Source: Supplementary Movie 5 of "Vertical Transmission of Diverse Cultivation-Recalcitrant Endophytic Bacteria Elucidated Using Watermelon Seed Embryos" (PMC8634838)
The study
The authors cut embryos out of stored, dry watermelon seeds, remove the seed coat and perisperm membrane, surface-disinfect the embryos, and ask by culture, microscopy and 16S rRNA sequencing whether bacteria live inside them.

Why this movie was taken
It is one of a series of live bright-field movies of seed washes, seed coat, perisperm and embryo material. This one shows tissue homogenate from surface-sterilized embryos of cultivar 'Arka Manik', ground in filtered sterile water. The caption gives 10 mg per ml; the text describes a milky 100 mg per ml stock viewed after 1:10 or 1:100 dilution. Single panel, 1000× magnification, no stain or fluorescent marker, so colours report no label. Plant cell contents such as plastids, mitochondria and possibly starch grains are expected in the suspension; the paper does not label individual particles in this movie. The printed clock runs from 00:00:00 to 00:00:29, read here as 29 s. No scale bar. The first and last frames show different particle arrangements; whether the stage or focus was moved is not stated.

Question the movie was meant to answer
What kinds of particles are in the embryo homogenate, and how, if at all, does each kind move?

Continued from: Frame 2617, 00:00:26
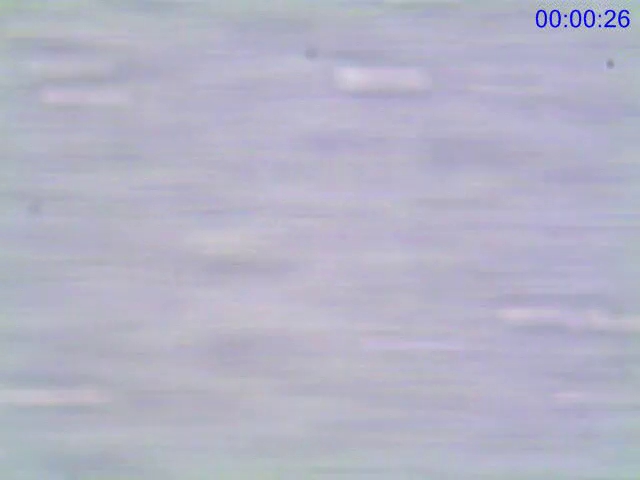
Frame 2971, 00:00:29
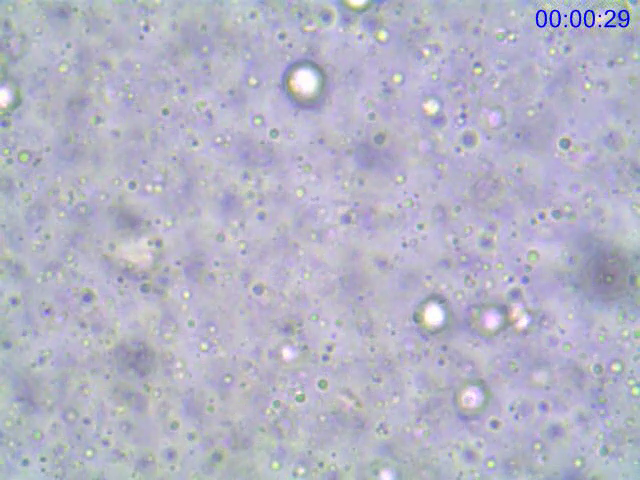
The homogenate ends as it began, as a passive suspension stirred by thermal motion with a slow drift added. With the slide at rest for nearly three seconds, fine granules change neighbours and depth continually, a small bright sphere below centre wanders about half its diameter, and the largest bright-centred spheres scarcely move. This gradient with size is what Brownian motion predicts. The granules also creep together toward the bottom edge, at about half a granule diameter per second and then nearly one, while the large spheres barely follow, so weak flow in the drop is likely.

The uneven streak now resolves into a row of a large bright sphere, a smaller sphere and a lobed body of two or three bright parts. Their spacing barely changes and the lobed body only rocks slightly, so its parts are probably attached droplets or an oil and protein aggregate; the spheres may simply lie nearby. A large dark body at the right edge stays out of focus and could be another aggregate. I see no fusion.

A short row of dark granules right of centre gathers only in about the last half second. Its members differ in size and depth and shift their spacing, so it is probably a chance alignment rather than a bacterial chain. No granule follows a sustained directed path of its own. That argues against obvious swimming, but non-motile bacteria could still lie among similar-looking organelles and oil bodies, which this unstained movie cannot separate.

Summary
Grinding the embryo releases stored reserves, organelles and any resident bacteria into water, where they form a mixed suspension with many particle sizes. Most traceable spheres bend light more strongly than water, as oil and protein bodies both would. From 0 to 3 s, fine granules change neighbours and depth while large spheres scarcely move, as Brownian motion predicts; a rod tumbles end-on and back almost in place. From about 4 to 20 s, the focal plane sweeps back and forth through the drop. Bodies switch between bright-centred, even and dark, reversibly and mostly in place, so these changes report depth rather than altered content. The sweep reveals two populations, probably near opposite faces of the drop. One (7 to 10 s) is a crowd of small and large, smooth, mostly separate spheres, probably floating oil. The other (12 to 18 s) has far fewer bodies, some attached, elongated or slightly angular, which may be settled protein bodies or oil held in protein. From 13 to 23 s, one touching pair rotates yet stays together. The slide is almost certainly moved from 23 s, with pauses at about 24 and 25 s that reveal clumped reserves. After it stops, at about 26 to 29 s, the new area shows the same passive, size-dependent motion.

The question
The movie answers this partly. It clearly separates fine granules, medium and large refractile spheres, a few ringed or pale bodies with inner structure, and aggregates (8, 13 and 24 s). Fine granules jiggle and rearrange fastest, medium spheres wander, and large spheres and aggregates barely move; the steadiest views are 0 to 3 s and 26 to 29 s. Granule displacement grows as in a random walk, on top of a slow shared drift toward the bottom edge of about half to one granule diameter per second that large bodies barely follow. The streaking from 23 s is probably slide movement. No particle shows sustained swimming: paths as straight and fast as several granule diameters per second would have stood out, although slower swimming, focus sweeps and short pauses could hide some. Particle identity stays unresolved: without stain, non-motile bacteria, plastids, mitochondria and small oil bodies can look alike.

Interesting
The adherent pair turns as a unit by 17 s and keeps two bright centres through 23 s. I am confident of the adherence and unsure of the cause. Oleosin-coated oil could stick without merging, but solid protein bodies would also stay separate. Seed oil bodies are lighter than water [PMC6864775], so knowing which face of the drop each population lies against would test its identity. Nile red with a protein stain would separate the two; for oil, protease treatment should promote fusion if proteins protect the surface.

The ringed body and its pale neighbour (7 to 10 s) have inner structure that most spheres lack. The pale body's inclusion matches the surrounding water when the sphere is sharp, which favours oil enclosing water over a protein storage vacuole with a dense inclusion; my confidence is moderate to low. Combined lipid and protein stains, with focus stacks of stationary bodies, could decide.

The short rod seen at 0 s looks like a round bright spot at about 1 s and is lost by 3 s, so round particles here are not all necessarily round. It could be a bacterium or a wall fragment. A short row of dark granules at 29 s is probably chance alignment. Confidence is very low. Bacterial FISH with a nonsense probe and a mock-homogenate control, plus faster video at fixed focus, would test identity and movement.

